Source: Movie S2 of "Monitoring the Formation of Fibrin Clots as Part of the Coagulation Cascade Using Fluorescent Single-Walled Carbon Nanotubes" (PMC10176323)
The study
The authors use single-walled carbon nanotubes (SWCNTs) that fluoresce in the near-infrared, coated with DPPE-PEG so that they bind fibrinogen, and test whether they can report on clotting when the enzyme thrombin converts fibrinogen to fibrin. The system is cell-free.

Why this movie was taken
It is the droplet version of the experiment, on a microscope slide without imposed flow. The droplet holds SWCNTs (1 mg/L) with 2 mg/mL fibrinogen; thrombin is added to a final 13 µg/mL. The medium is probably PBS, as the serum movies are labelled FBS. By the methods, thrombin is added a few seconds into filming; the exact moment is not given for this file. Single grey-scale panel: near-infrared emission (above 900 nm, 730 nm excitation, 100x objective); bright signal is nanotube fluorescence. Fibrinogen, fibrin and thrombin are not labelled separately. One frame every 0.2 s, printed clock 0.0 to 39.8 s. Scale bar 10 µm.

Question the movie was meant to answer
How are the fluorescent nanotubes distributed, how do they move, and does either change during the recording, and when?

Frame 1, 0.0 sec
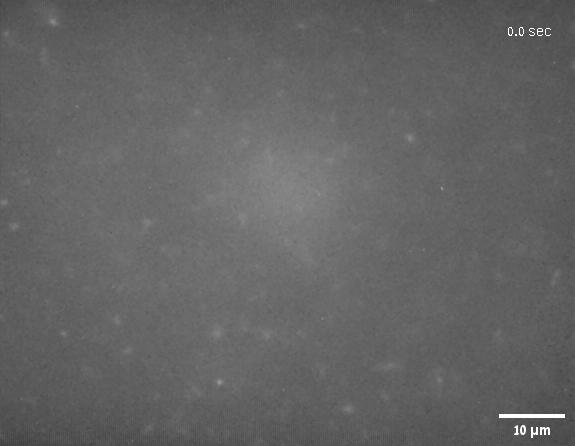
The system is the last step of blood clotting, rebuilt without cells. Fibrinogen is a soluble, elongated protein whose polymerisation sites are masked by fibrinopeptides. From other work, thrombin cuts these peptides off, and the exposed knobs then dock into pockets on neighbouring molecules. The resulting fibrin monomers line up half-staggered into protofibrils, which bundle into fibres and branch into a gel. At 13 µg/mL, thrombin is plentiful, so polymerisation could plausibly take only seconds once mixed.

Only the nanotubes emit here. Because their DPPE-PEG coating binds fibrinogen, they should be drawn into growing fibrin and report it indirectly, by clustering, by losing their Brownian freedom, or by changing brightness. Pipetting thrombin into the droplet can also stir it, so drift alone would not show clotting.

At the start, the nanotubes appear dispersed: sparse, faint spots, some sharp and many blurred, lie scattered over a diffuse glow, as expected for particles at different depths in liquid. A few elongated smears may be nanotubes moving during the exposure or small bundles. The broad central brightening probably reflects illumination plus out-of-focus emission. No strands or network are outlined, which fits unclotted fibrinogen, although bare fibrin would be invisible and one frame cannot show mobility.

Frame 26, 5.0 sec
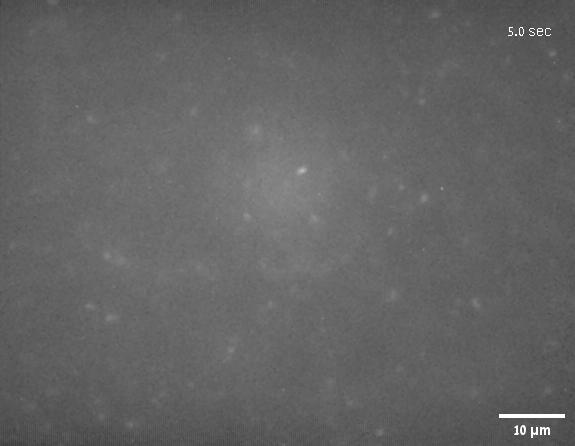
Over these five seconds the nanotubes wander as free Brownian particles, so there is no sign yet of a fibrin network holding them. From one frame to the next, many can be followed for a second or so. They step about 1 µm (rms) in 0.2 s, and their squared displacement grows in proportion to time, which gives a diffusion coefficient of roughly 1 µm²/s. That is reasonable for submicrometre rods carrying a fibrinogen coat. Net drift stays below about 0.4 µm/s, so stirring contributes little.

Some tubes brighten into focus while others leave the thin focal plane, and within a second the pattern of tubes in focus is new. The tubes remain separate, and the single bright spot now near the centre is no more than the fluctuation seen throughout, so it is not evidence of clustering.

Thrombin may not have arrived, or early protofibrils may be too short and unconnected to restrain the tubes.

One correction: several of the sharpest points noted earlier have not moved at all, so they are probably camera pixels, not nanotubes, and should not be read as trapping.

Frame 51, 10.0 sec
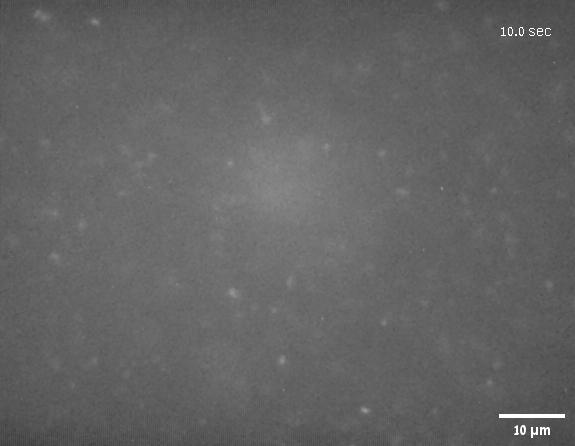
The system has not visibly changed: the nanotubes are still dispersed and free in liquid at 10 s. Those in focus are replaced between samples about a second apart, and no spot stays or returns in place as a tube held in a fibrin mesh should. Their steps are as long as before, about 1 µm in 0.2 s, with hardly any shared drift, so diffusion through a focal plane roughly a micrometre thick is enough to explain this turnover. The few brighter spots are transient and separate, and neither the number of tubes in focus nor the diffuse glow rises steadily, so there is no evidence of clustering or a brightness response.

From known thrombin kinetics, this dose should release most fibrinopeptide A within seconds once well mixed. Thrombin may therefore not have been added yet, or its delivery into this field may be the slow step, since it would take far longer to diffuse a millimetre. Equally, cleavage may have begun without forming a connected gel; unlabelled protofibrils would not show.

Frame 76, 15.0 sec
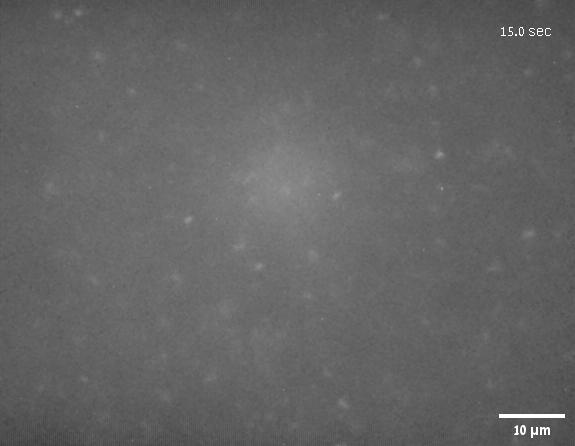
The system still behaves as an unclotted liquid at 15 s. At every sampling, a different sparse set of nanotubes is in focus, and no tube is held in place. Bright ones, such as the tube just below the centre at about 11 s, are gone by the next sample, and they neither gather into clusters nor align along strands. The central glow stays put while the tubes turn over, so it is not a growing clot.

This persistence does narrow things a little. Tubes bound through their fibrinogen coating should be anchored even in a mesh with pores wider than themselves, so a connected fibrin gel probably does not yet exist at this depth. That does not exclude cleavage: in known fibrin assembly, protofibrils lengthen during a lag before they bundle and gel, and tubes attached to short ones would still drift. Late or uneven arrival of thrombin explains the frames equally well.

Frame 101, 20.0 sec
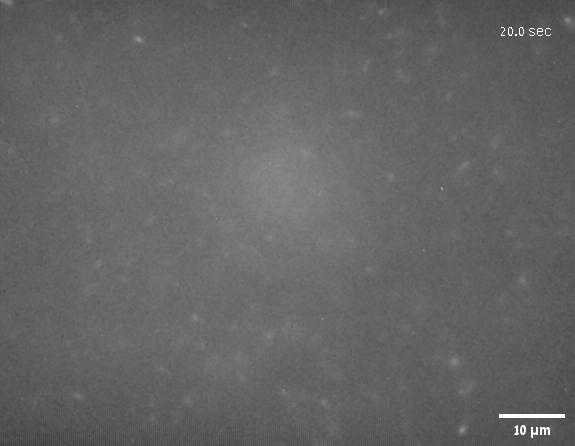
The nanotubes are still dispersed and mobile at 20 s, so the system has not visibly changed and still behaves as a liquid. Different tubes come into focus at nearly every sampling. Two bright ones lying about 3 µm apart below the centre at 19.2 s are gone by 20.0 s, so they were a chance encounter in the focal plane, not a cluster nucleating on fibrin.

One possible exception is a bright tube toward the lower right, which seems to stay nearby from 18.4 to 20.0 s, though its identity is uncertain. If it is a single tube, it shifts by roughly 1–2 µm per sample, about what free diffusion predicts for a submicrometre tube. That would be too much for firm anchoring and would argue against fast stirring there.

With no gelation visible halfway through, effective thrombin has probably not yet reached this field, or assembly remains in its pre-gel lag.

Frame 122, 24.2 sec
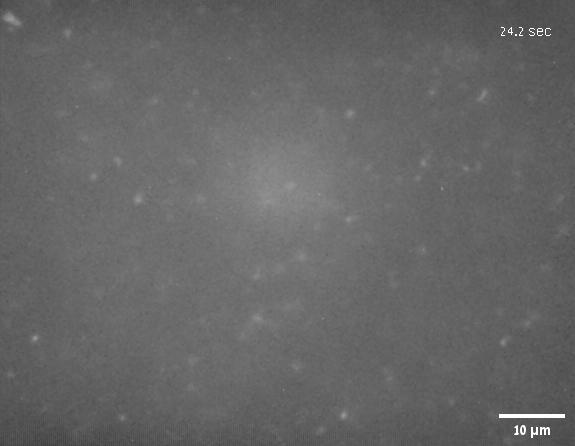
The nanotubes still move as free particles at 24.2 s, so no connected fibrin gel is apparent. The tubes in focus are replaced between samples, and the two bright ones below the centre at 22.8 s have no counterparts in place 0.8 s later. One elongated tube in the upper left can probably be followed from 20.0 to 21.4 s. It travels about 2–3 µm per sample and its long axis swings round, implying that it both translates and rotates freely, which a tube anchored along fibrin could not do.

A larger, brighter particle about 3 µm long lingers at the upper left corner from 22.8 to 24.2 s, shifting only about 1 µm per sample. Its size alone could slow its diffusion. It may be a bundle present from the start or tubes joined by fibrin oligomers; one object at the edge cannot decide, and the other tubes show no general slowing or clustering.

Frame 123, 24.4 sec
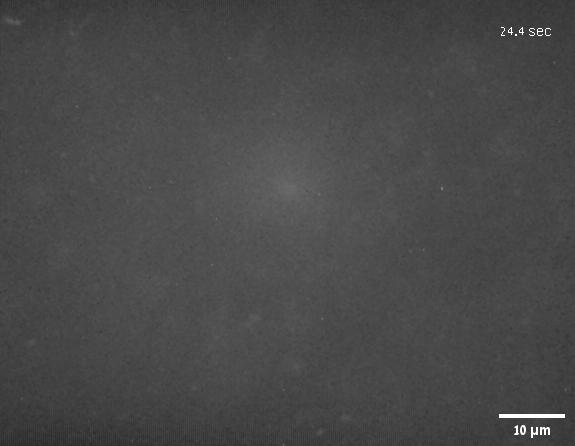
The system has been disturbed abruptly: within 0.2 s nanotube emission and the diffuse glow fall across the whole field, and most distinct tubes disappear. Fibrin assembly would be expected to spread and build gradually, so a step this uniform is more likely physical. The probable cause is thrombin being pipetted in, which could shift the liquid and focal plane, dilute the tubes or briefly obstruct the light. A drop in illumination or exposure would look similar, and one frame cannot separate these.

A few tubes leave faint counterparts near their former places, and the large upper-left particle persists as a dim streak. They were therefore not all swept far sideways; dimming, defocus or displacement partway through the exposure could explain this.

If this is the addition, the earlier seconds were a fibrinogen-only baseline, and my suggestions of slow thrombin delivery or a pre-gel lag were probably wrong. Neither clustering nor anchoring is visible yet.

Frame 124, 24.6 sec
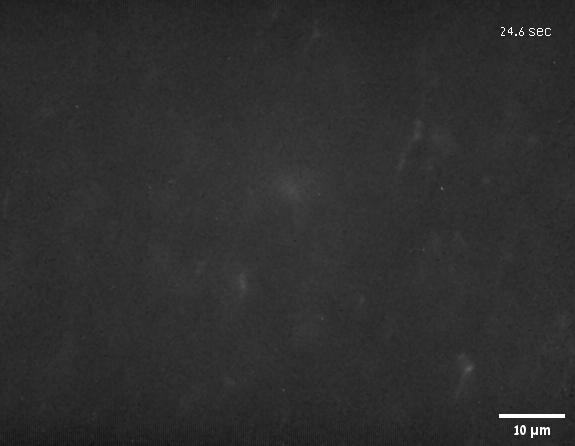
The liquid is probably flowing through the field now. Several nanotube signals that were absent 0.2 s ago appear as streaks about 4–8 µm long, roughly parallel, while the large upper-left particle is gone. That is too long for a submicrometre tube and too far to diffuse in one exposure. If the streaks are motion blur, the tubes move at about 20–40 µm/s or more, as expected if thrombin solution has just been pipetted in. The hooked streak at lower right could be a tube turning in an eddy.

The alternative is that these are tubes already gathered on fibrin strands. A single frame cannot exclude this, since flow would also align strands, but they would have to hold their shape in later frames.

Emission and diffuse glow fall further, so the drop spans at least two frames. Dilution or displacement of out-of-focus tubes fits, though reduced excitation remains possible. It is not evidence of fibrin quenching the tubes, and no connected network or arrest is visible.

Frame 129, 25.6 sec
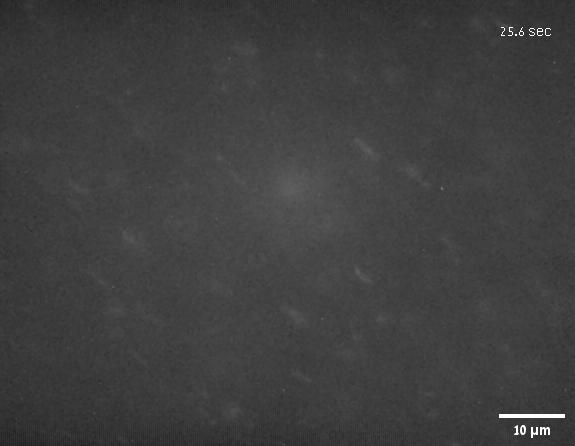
The liquid is carrying the nanotubes coherently through the field, so they still report flow and not a fibrin network. From 24.8 s, separate tubes on the right travel together toward the upper left. The best-followed one covers about 5 µm per 0.2 s, then nearly 7 µm by 25.6 s, or roughly 25–35 µm/s. Most streaks lie along this travel, and their tilt changes with its direction, which supports motion blur over tubes lined up on fibrin strands. The flow also turned sharply between 24.6 and 24.8 s, as expected from a jolt such as pipetting.

If thrombin has entered, such flow would bring it in far faster than diffusion and start fibrinopeptide cleavage. Protofibrils could be forming unseen, but no tube stops or gathers with others, so no stationary gel holds them here.

The whole-field emission flickers, then rises in one step at 25.6 s. This weakens my dilution explanation for the dimming and favours altered illumination, focus or optical path. It is too abrupt and uniform to read as a fibrin response.

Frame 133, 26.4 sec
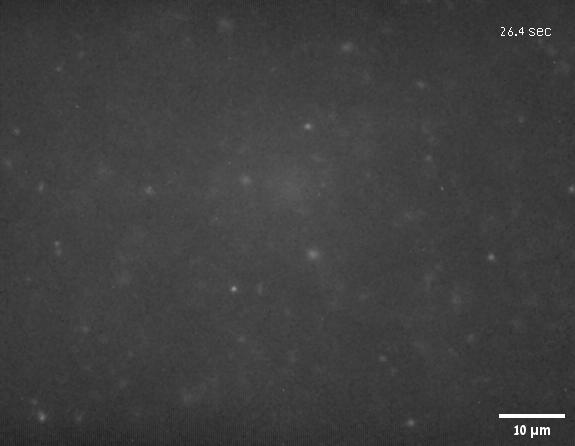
The flow is easing, so the nanotubes are carried more slowly, but they have not stopped. Several can be followed together toward the upper left, then more directly leftward. One to the right of centre covers about 3 µm in the first 0.2 s and about 1.5 µm in the last, while two others still move roughly 1.5–2.5 µm in that last step. By 26.4 s the long streaks have become mostly compact spots, which confirms that their length was motion blur, not tubes strung along fibrin.

Viscous damping after thrombin was probably pipetted in would explain this slowing. Early fibrin could add drag, but so far nothing requires it: the tubes stay well separated and none is pinned. The tubes look sharper and more numerous probably because less-blurred light is concentrated into smaller spots, so this is not evidence of a fluorescence response or recruitment to fibrin.

As the flow dies away, the useful test is whether the tubes regain Brownian wandering, as in a liquid, or settle into fixed positions, as a connected fibrin mesh would impose.

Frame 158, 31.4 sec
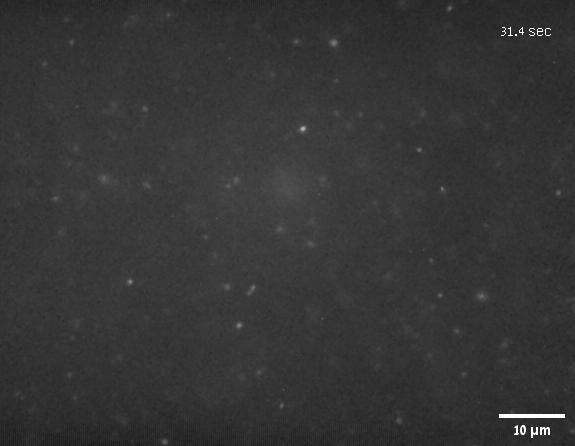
Fibrin has probably now formed a connected gel, and it is still tightening around the nanotubes. From about 27 s many stay at recognisable sites, which none did before 24 s. The bright tube above the centre remains within about half a micrometre for over 4 s, whereas free diffusion earlier carried tubes about 1 µm in 0.2 s.

The arrest is progressive rather than sudden: more tubes settle as the seconds pass, and those already held wander less, from about 0.3 µm (rms) at 27–29 s to about 0.2 µm by 31 s. The hold is elastic: the elongated tube below the centre still swings by some 10° in place, and others blur and sharpen, as expected for tubes tethered by their fibrinogen coating in a young, loose mesh.

Arrest beginning within about 3 s of the disturbance supports thrombin entering at 24.4 s. Adsorption to glass is a weaker explanation, because in other droplet recordings of this study the glow drops in the same way yet the tubes keep moving for minutes.

The diffuse glow sinks further and levels off by about 28 s at roughly half its starting value, while individual tubes stay bright. This points to fewer out-of-focus tubes, as from dilution or a changed depth, rather than weaker excitation. The tubes remain dispersed, without strands or clustering, so lost mobility is the clearest report of clotting.

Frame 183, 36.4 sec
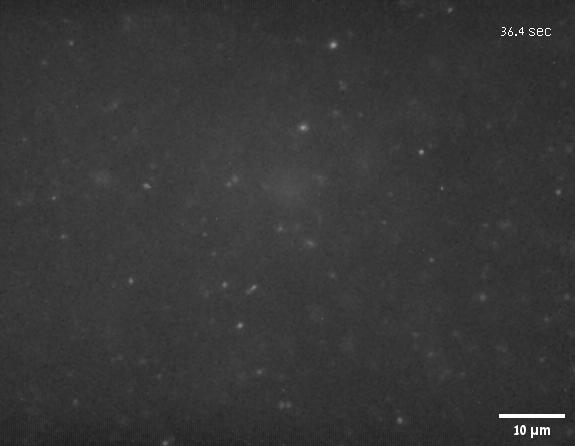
The fibrin gel, inferred from the tubes' arrest, is not only holding but stiffening. Over these 5 s more than forty nanotubes keep their sites, and their wander shrinks from about 0.2 µm (rms) at 30 s to below 0.1 µm. The elongated tube below the centre shows the same for rotation: its swing of about 10° falls to about 3°, so it is now held in orientation as well as place. Further tubes also settle at fixed sites. Such tightening is what growing, bundling protofibrils with added branch points would be expected to cause, although the fibrin itself cannot be seen.

Some tethers still give. The bright tube above the centre fades to a faint blur at 32.2–33.0 s, then is bright again at the same site from about 34 s, probably after moving out of the focal plane and being drawn back. A tube at right strays about 2 µm, dims, then returns close to its start. Recoil in depth favours tubes held in an elastic mesh over adsorption to glass. These looser tubes may sit in larger pores or on slacker tethers.

The held tubes look about a fifth brighter than at 30 s, but settling within the focal plane could explain that, so it is not a clear fluorescence response. No strands or clusters appear; mobility remains the readout.

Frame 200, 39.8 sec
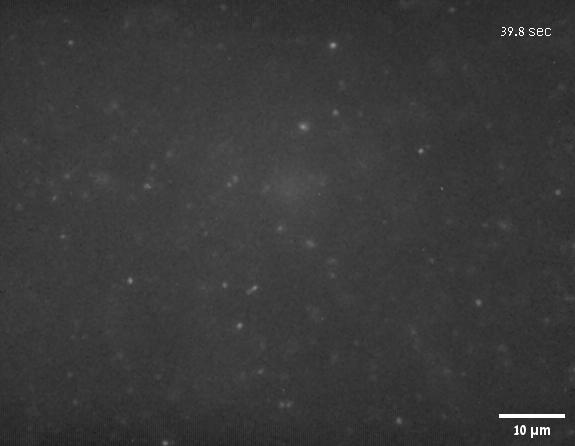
The fibrin gel, still inferred only from the nanotubes' arrest, holds to the end, and its tightening has now levelled off. More than forty tubes, including the elongated one below the centre, wander less than about 0.1 µm (rms), scarcely less than a few seconds ago, and that tube keeps its orientation within about 3°. At this precision any further stiffening would be hard to see, so fibrin bundling may continue unseen.

Local looseness also persists. The tube at lower right roams about 1.5 µm and dims and brightens as it shifts in depth, so it is probably on a slack tether or caged in a larger pore. Another, below the centre, fades almost from view at 37.6–38.0 s and is bright again at the same site by 38.6 s, again suggesting elastic recoil.

Overall, the tubes stay dispersed. Their motion changes from Brownian, through a brief flow at about 24–26 s, to confinement that begins near 27 s and tightens until about 36 s. Thrombin-driven gelation, starting within roughly 3 s and maturing over about ten more, is the likeliest cause, though adsorption to glass is not excluded for the stillest tubes. No sustained fluorescence response accompanies this last interval.

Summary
Thrombin removes fibrinopeptides from soluble fibrinogen; the exposed knobs let fibrin monomers assemble into protofibrils, fibres and finally a gel. This is known from other work. Here only the nanotubes emit, so they report fibrin indirectly through the fibrinogen bound to their coating.

From 0 to 24.2 s the nanotubes were dispersed and diffused freely, at roughly 1 µm²/s and with little drift, as in unclotted liquid. At 24.4 s emission dropped abruptly, and from 24.6 s flow carried tubes at roughly 20–35 µm/s. This was probably thrombin being added, later than the "few seconds" in the methods; the study's other droplet recordings that I compared show a similar drop at about 23–25 s. Flow eased by 26.4 s. From about 27 s tubes began to hold their sites, and confinement tightened until about 36 s: the wander of held tubes fell from about 0.3 to below 0.1 µm (rms). A connected fibrin gel probably began to form within about 3 s of the disturbance and stiffened over the next ten, although fibrin itself was never visible. I found no strands or progressive clustering.

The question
The movie answers clearly for movement, and only partly for cause. The nanotubes remain scattered as separate spots throughout (0.0, 15.0 and 39.8 s). They move freely until 24.2 s, are swept by flow from about 24.6 to 26.4 s, and are then increasingly confined: almost none of the brighter tubes hold a site for 5 s before the disturbance, about a quarter do at 28 s and about two thirds from 33 s. More tubes appear in focus afterwards, and they look sharper, partly because they blur less. Fibrin is the likeliest cause of arrest, but thrombin's entry is inferred. None of the recordings I compared is known to be thrombin-free. Four other droplets, from a series with different fibrinogen and thrombin concentrations, dimmed in the same way while their tubes kept moving for minutes. Addition alone, or the glass, therefore does not stop them.

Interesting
First, arrest is gradual and uneven. If the wander is thermal, the fall in its variance means the tethers stiffened several-fold, perhaps tenfold, and one elongated tube lost its swing in step. Meanwhile other tubes still roam 1–2 µm or leave focus and reappear at the same site, which could reflect tether slack, pore size or local stiffness. I am confident of the tightening, less of its cause. Three-dimensional tracking with labelled fibrin, across fibrinogen doses, would test it.

Second, arrest comes without visible strands or clustering, so the tubes may be caught in a fine, early mesh before bundling. In the study's channel recording under flow, the tubes instead appear in bright clumps 10 µm or more across, so flow may gather what a still droplet leaves dispersed. This is tentative, since bare fibrin is invisible. Simultaneous turbidity or labelled-fibrin imaging would time arrest against bundling; buffer without thrombin, or GPRP peptide to block knob–pocket binding, should prevent it and exclude glass adsorption.

Third, the diffuse glow falls to about half while individual in-focus tubes stay at least as bright. Weaker illumination or general quenching would have dimmed both, so fewer out-of-focus tubes, through dilution or a change of depth, seems likelier. The same fall where tubes stay mobile shows that it does not report the gel. In other work fibrinogen binding itself quenches these tubes by about 80% (PMC4729864), so they were probably already dimmed from the start. Matched buffer injections with a reference fluorophore would separate these.

